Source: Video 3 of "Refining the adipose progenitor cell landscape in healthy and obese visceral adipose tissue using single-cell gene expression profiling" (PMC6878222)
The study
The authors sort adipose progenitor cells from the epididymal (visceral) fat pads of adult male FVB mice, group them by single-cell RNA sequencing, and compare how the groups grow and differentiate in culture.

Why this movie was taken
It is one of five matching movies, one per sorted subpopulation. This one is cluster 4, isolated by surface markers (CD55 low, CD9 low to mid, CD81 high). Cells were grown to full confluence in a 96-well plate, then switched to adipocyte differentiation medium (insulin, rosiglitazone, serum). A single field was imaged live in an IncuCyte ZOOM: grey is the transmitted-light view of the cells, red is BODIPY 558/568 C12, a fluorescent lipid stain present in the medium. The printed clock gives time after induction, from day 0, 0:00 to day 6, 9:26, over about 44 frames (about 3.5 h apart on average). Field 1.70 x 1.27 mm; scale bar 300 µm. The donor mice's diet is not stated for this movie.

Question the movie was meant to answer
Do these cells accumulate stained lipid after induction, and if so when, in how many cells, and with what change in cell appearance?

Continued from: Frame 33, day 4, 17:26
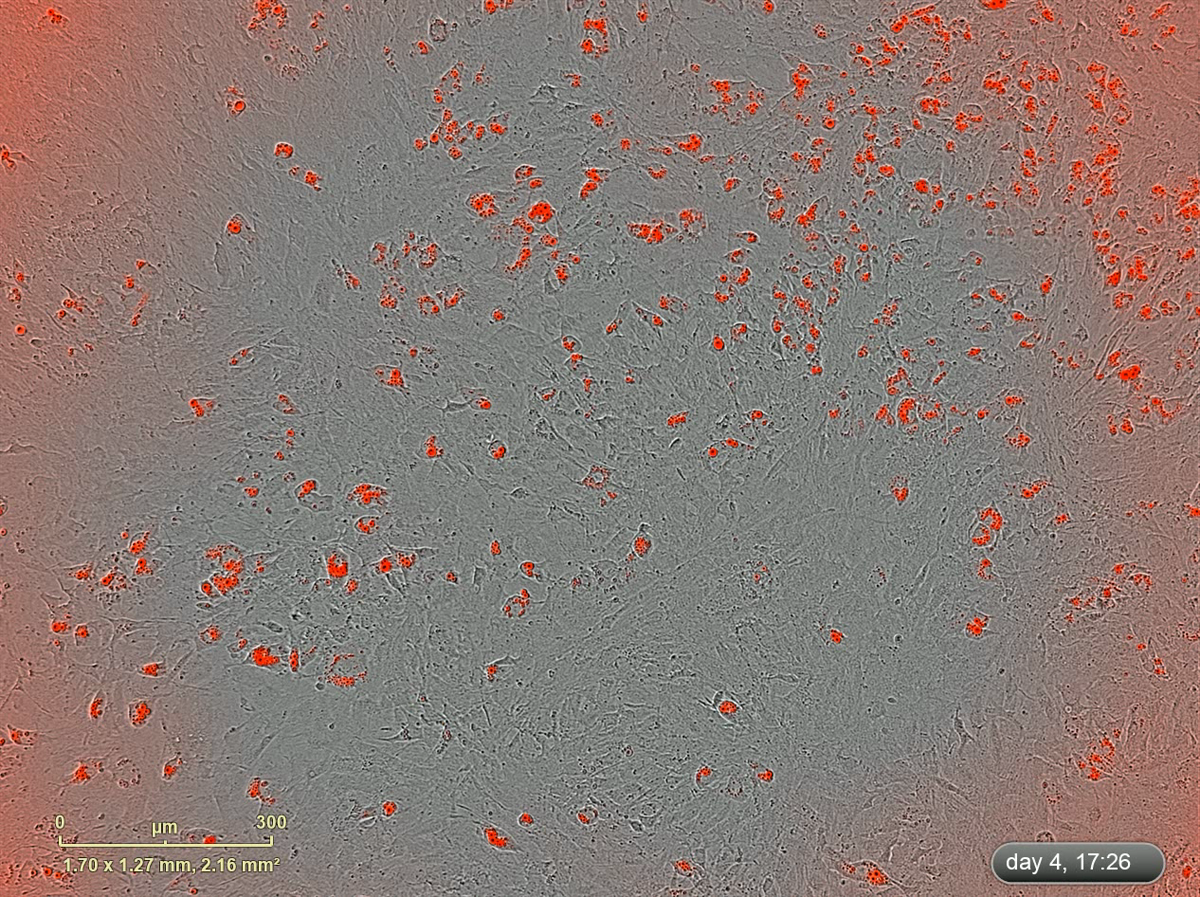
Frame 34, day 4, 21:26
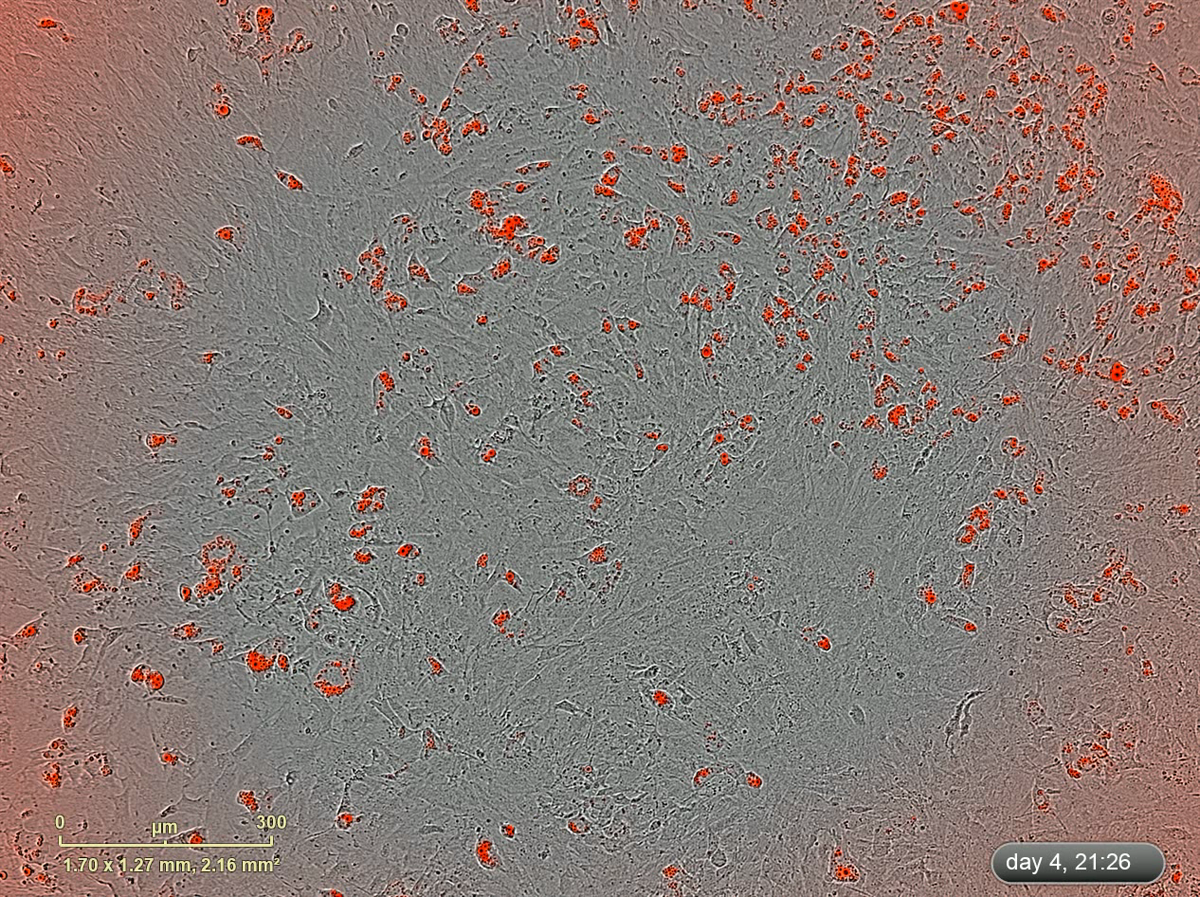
The progenitors mostly consolidate their lipid stores over these four hours, with no clear new wave of recruitment. The same broad population carries BODIPY, and the lower central sheet stays mostly unstained. Established responders persist, including the large cell at lower left with droplets ringing its probable nucleus. In the crowded upper-right region, droplets stand out more individually, and one cell near the right edge now shows several large ones. They may be growing by triglyceride synthesis or fusion, but sharper focus could also produce this. Cells remain multilocular.

Loaded cells are still mobile and flexible in shape. Two rounded ones at upper left become elongated, and a stained cell in the lower centre appears to shift by tens of micrometres relative to its neighbours. Rounding is therefore not always a one-way step once lipid storage begins, as my earlier note could imply.

Marginal haze weakens while cellular stain persists, further separating background from stored lipid.

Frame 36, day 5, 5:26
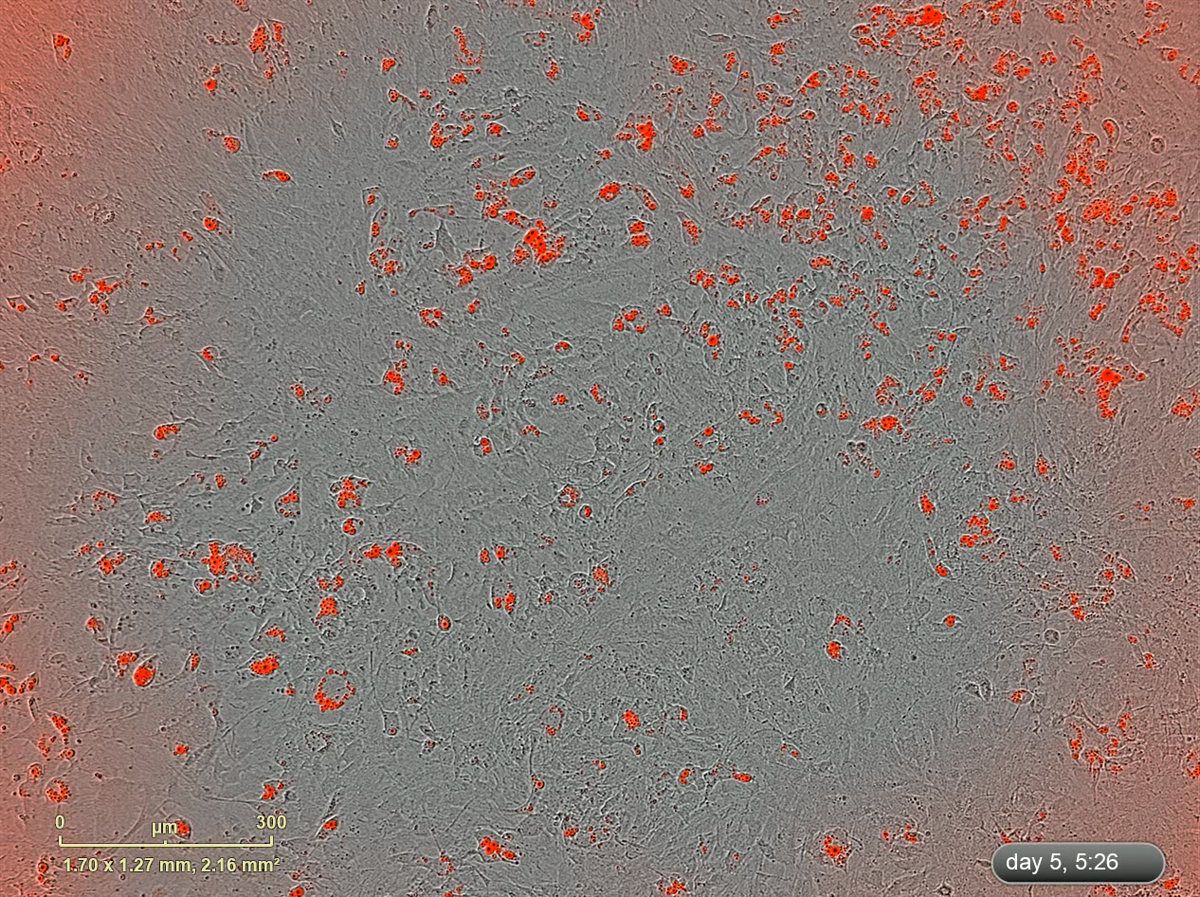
The adipogenic cells keep their lipid and pack it more densely, with modest recruitment over these eight hours. Separable stained clusters rise from about 270 to about 300. About a third of that gain is in the lower central sheet, where small, lightly loaded cells increase from roughly 20 to 30; this late region is now starting to respond, though it stays the sparsest. The upper-right population forms more continuous stained groups, and the ring-shaped cell at lower left persists with fuller droplet clusters. This fits ongoing fatty-acid esterification, although the haze returns at the margins and may inflate apparent gain there.

Loaded cells also keep rearranging: the group above centre shifts by tens of micrometres and draws together, probably by crawling and traction through the sheet, since droplets alone would not gather cells.

A few refractile rounded bodies appear around the centre and right, including a close pair with little stain. Division, detachment or death could each explain them.

In the right-edge cell, the cluster of large droplets resolves into one dominant round droplet about 17 µm across with smaller ones beside it. Droplet fusion would produce this, and is seen live in 3T3-L1 adipocytes [PMC5407891], but growth of one droplet or overlap could look the same at four-hour intervals. Cells with resolvable droplets otherwise remain multilocular.

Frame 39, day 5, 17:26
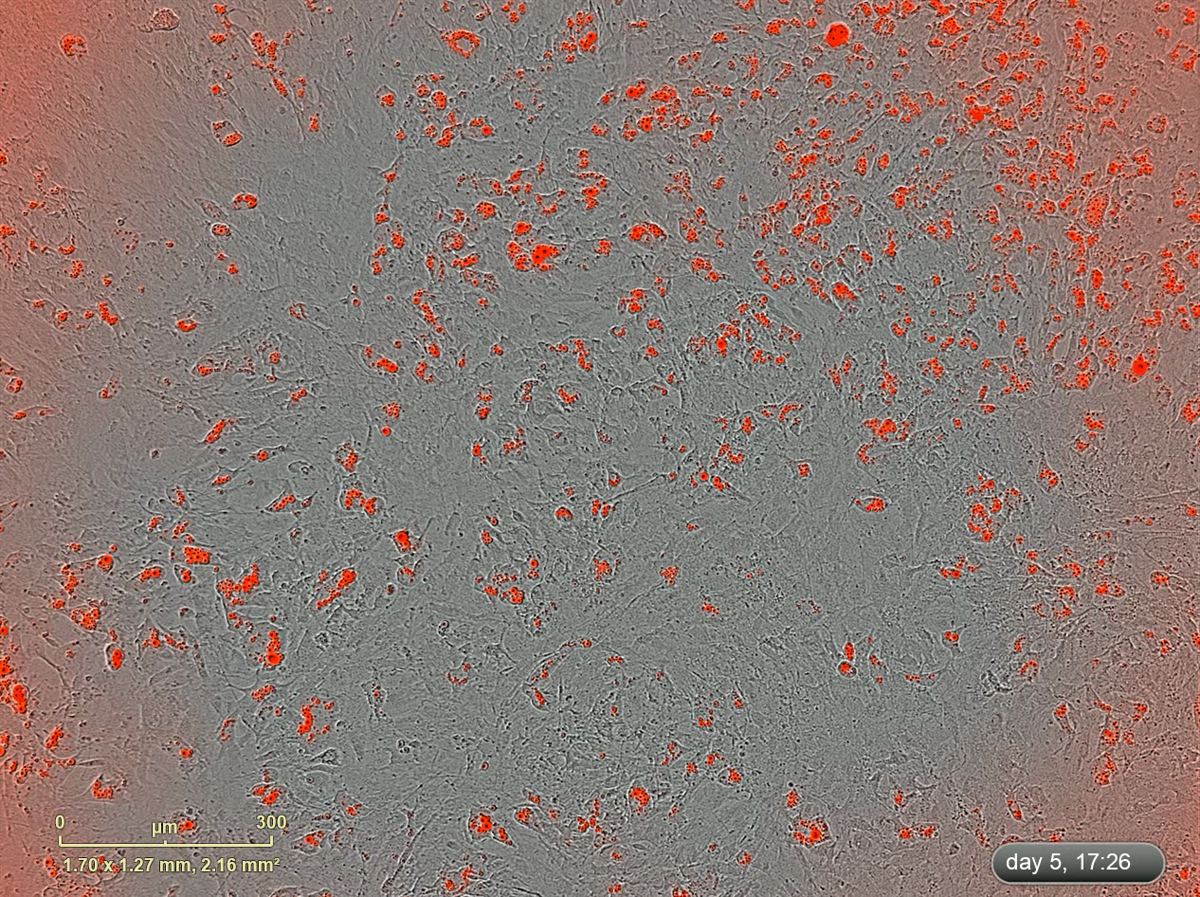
The adipogenic cells enter a further phase of recruitment while mature responders enlarge and rearrange their stores. Over these twelve hours separable BODIPY-bright clusters rise from about 300 to about 400 and the stained area grows by more than a quarter. The strongest relative gain is in the lower central sheet, where loaded cells nearly double and stain along the lower edge roughly doubles; dark granules there take up stain in place. Cells that were slow to respond can therefore still enter the programme on day 5, which argues against a region made only of non-adipogenic cells. In the dense upper-right population, many cells show separate, rounded droplets several micrometres across.

Loaded cells stay plastic: the ring-shaped cell at lower left contracts over about 8 h, and its droplets gather into an irregular crescent, so a droplet ring is not a fixed stage. The cytoskeleton probably reshapes the cell and carries its droplets along.

The large droplet near the right edge becomes a smooth sphere of almost 20 µm. Small droplets surround it within what looks like one spread cell outline, so it is probably one very large droplet in a living multilocular cell, and not a cell rounding up. Near the upper edge, by contrast, a whole loaded cell has rounded up by 13 h, with several droplets visible inside; it may be dying, detaching or only contracted. The little-stained pair noted at 5 h is gone within 4 h, compatible with division and re-spreading or with detachment.

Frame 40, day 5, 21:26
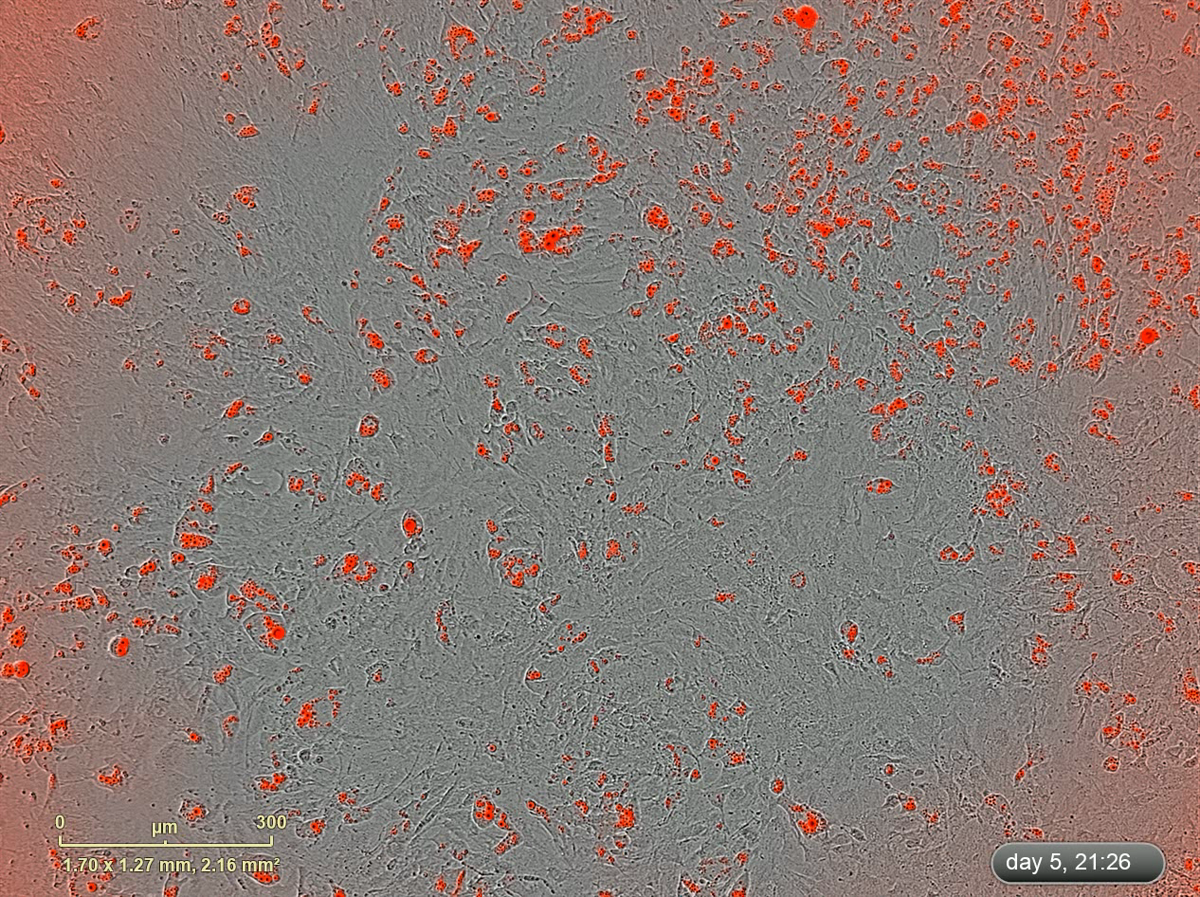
The adipogenic cells continue to mature over these four hours by rearranging and refining their lipid stores, with no clear wave of new responders. In the dense right-of-centre population, many cells carry distinct BODIPY-bright droplets of mixed size, and a few hold one larger droplet among smaller ones. Ongoing esterification with some droplet growth or fusion would give this mix, but the larger droplet near the centre was already present at 17 h, so no fusion is shown there. Most cells remain multilocular.

Loaded cells still move and reshape. Those above centre regroup into an arc beside a flat, unstained area, probably spread progenitors that have not responded. About 20 µm of the displacement is shared across the field and is stage shift, so only movement beyond that belongs to the cells.

The very large droplet near the right edge persists at about 20 µm beside small ones, so it is a lasting store. The rounded loaded cell at the upper edge also persists, and another stained mass at upper right has now rounded up. Lasting at least eight hours makes mitosis unlikely for the upper-edge cell, but rounded living and dying cells both remain possible. The lower central sheet keeps the responders it gained and is still about half as densely stained as the field average.

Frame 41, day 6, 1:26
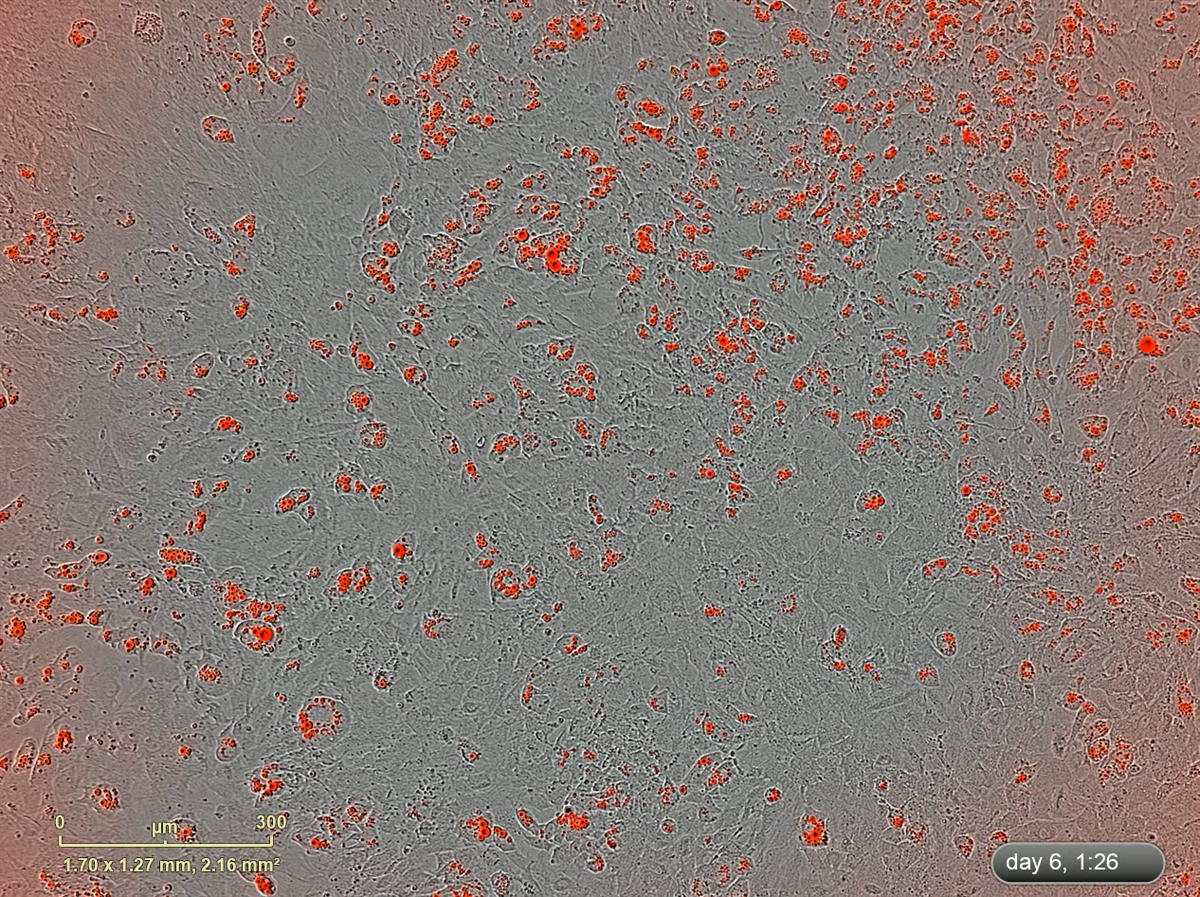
The adipogenic cells keep remodelling their lipid stores, with no clear recruitment wave over these four hours. In the dense upper-right population, BODIPY resolves into separate droplets of mixed size, many beside smaller dark granules with little stain. These could be young droplets, so stain may still undercount storage. The stained area falls somewhat while the haze weakens and the focus sharpens, and matching wells dip at the same hour, so this is not evidence of lipid loss.

Individual cells change shape quickly and reversibly. The lower-left cell whose droplet ring had collapsed into a crescent opens again into a broad ring around a clear centre, probably the nucleus, as if the cell had re-spread. One cell can thus pass from ring to crescent and back within a day, while keeping its lipid.

The rounded, loaded body at the upper edge is gone, and a spread cell with several separate droplets lies close to where it should be, so it probably flattened again and had not died. The rounded mass at upper right has also lost its smooth outline. The right-edge cell still carries its droplet of about 20 µm with smaller ones inside a broad outline. A foamy, almost unstained cell at upper left could be vacuolated, dying or poorly labelled. The lower central sheet remains sparser than the rest.

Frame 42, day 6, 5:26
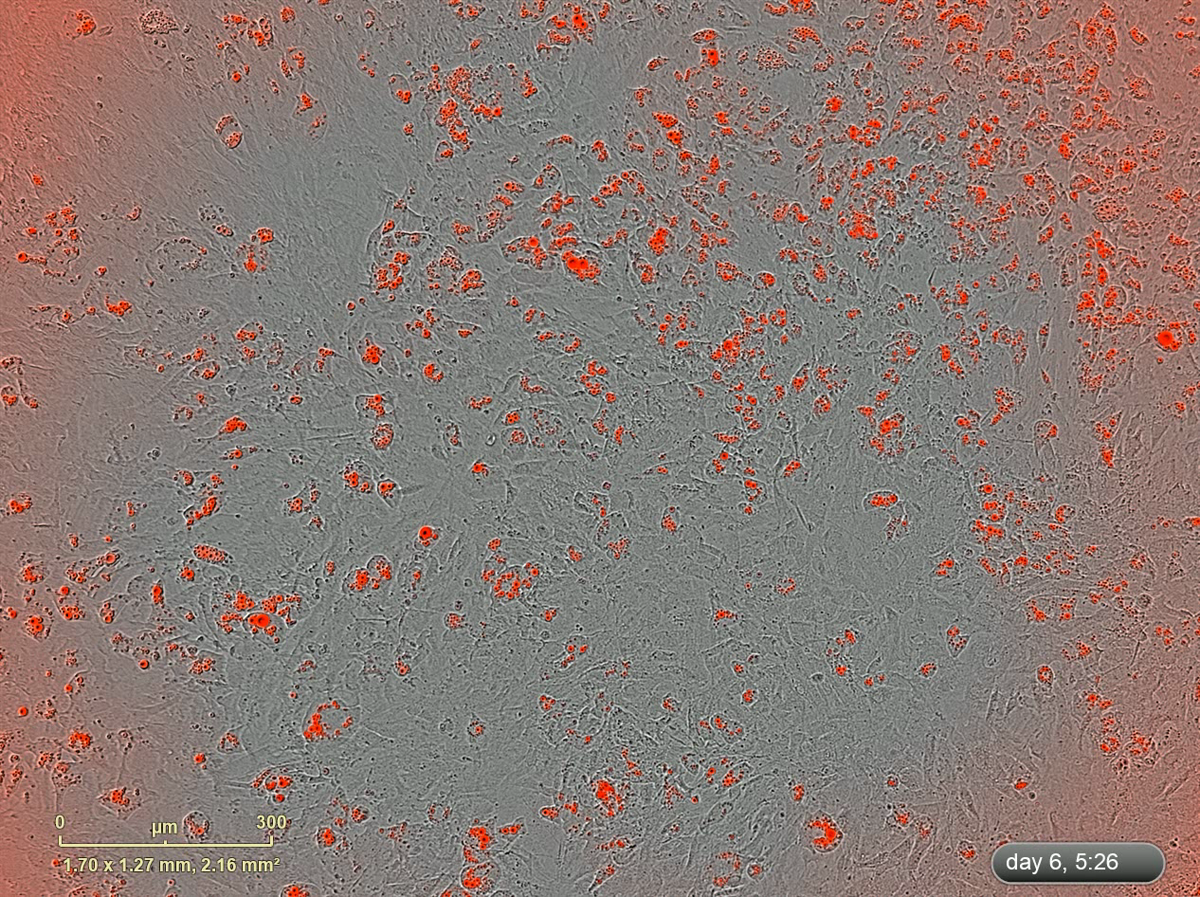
The adipogenic cells keep their droplets and go on redistributing them, with no clear wave of recruitment. In the dense upper-right population the stain has thinned: its stained area is about a quarter below that at day 5, 21 h, although focus and haze are now back to their former levels and droplets remain plain in transmitted light. The matching wells of other clusters fade over the same hours, so a shared change in dye, medium or imaging is more likely than lipolysis in these cells.

Above centre, a loaded group that had spread into an arc separates into more compact cells. One holds two large BODIPY-bright droplets, now tightly pressed together but still showing two lobes. This could precede fusion, but both were large and adjacent four hours ago, so contact alone does not show it.

Droplet arrangement remains reversible. The broad ring at lower left becomes lopsided as its stain gathers on one side, while a compact mass at lower right opens into a crescent. Cytoskeletal transport and cell reshaping probably drive both. A cell left of centre carries its large droplet tens of micrometres, more than most neighbours shift, so storage still does not prevent migration.

The foamy upper-left cell persists almost unstained, which makes rapid death less likely but leaves vacuolation or poor labelling open. Added signal at the margins is haze and not storage. The lower central sheet stays sparser, but by a smaller margin.

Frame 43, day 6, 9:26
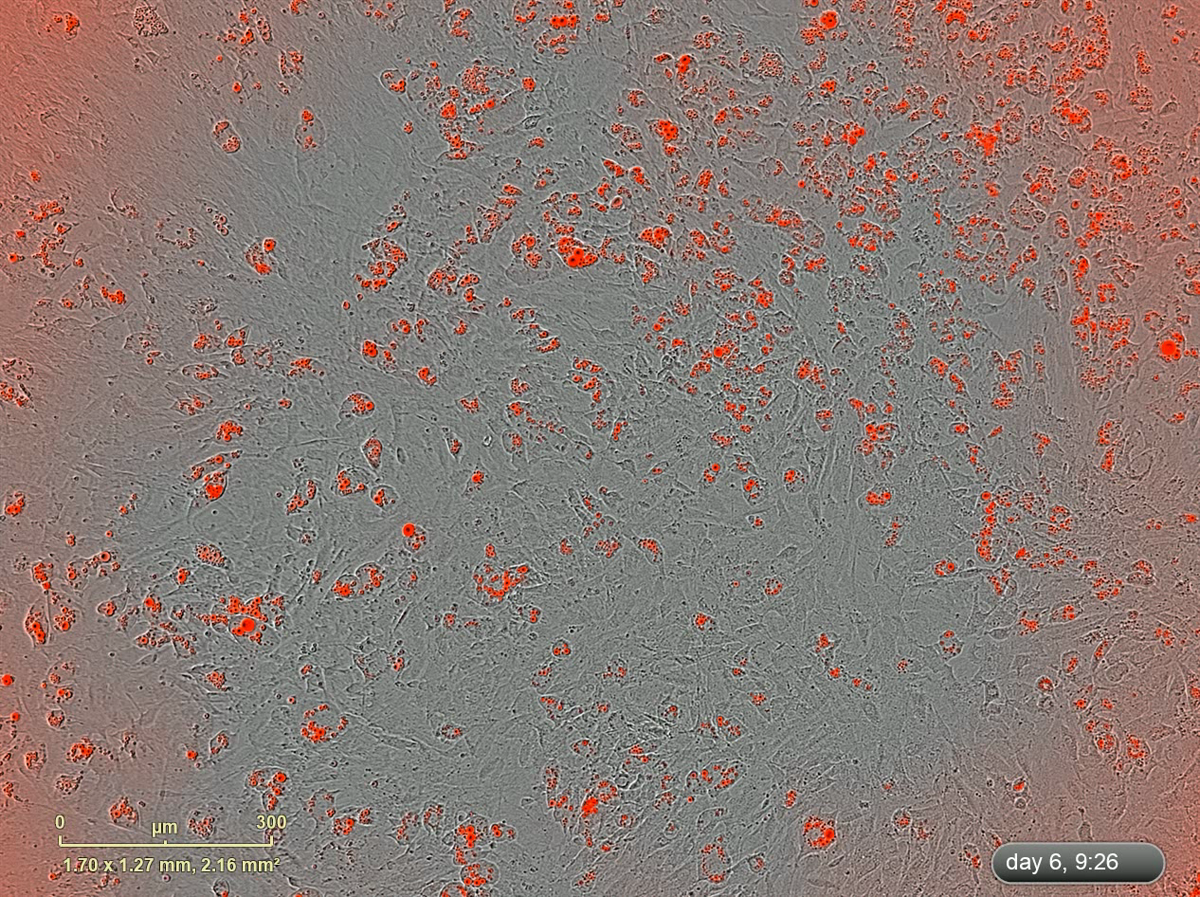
The adipogenic cells end the movie still redistributing their lipid, with no clear recruitment wave. In the dense upper-right population, one compact BODIPY-bright mass opens into separate droplets while a nearby group of droplets gathers into a solid mass. Opposite changes within four hours suggest packing or overlap, probably driven by cell reshaping and droplet transport, so merged stain alone is poor evidence of fusion. The pair of large droplets pressed together above centre likewise still resolves as two. The cell left of centre keeps its large droplet, now at its margin.

The foamy upper-left cell persists almost unstained. The right-edge cell keeps its sphere of about 20 µm with small droplets around it inside one outline, as expected of a single very large droplet.

Overall, this cluster is clearly adipogenic but late and uneven: lipid appears a little under two and a half days after the clock starts, recruitment continues until late on day 5 and then levels off, and roughly 400 separable clusters now hold mostly multilocular stores. The lower central sheet responded about two days after the upper right and remains sparser. Unstained spindles show incomplete response by day 6, whether from inherited differences or local conditions.

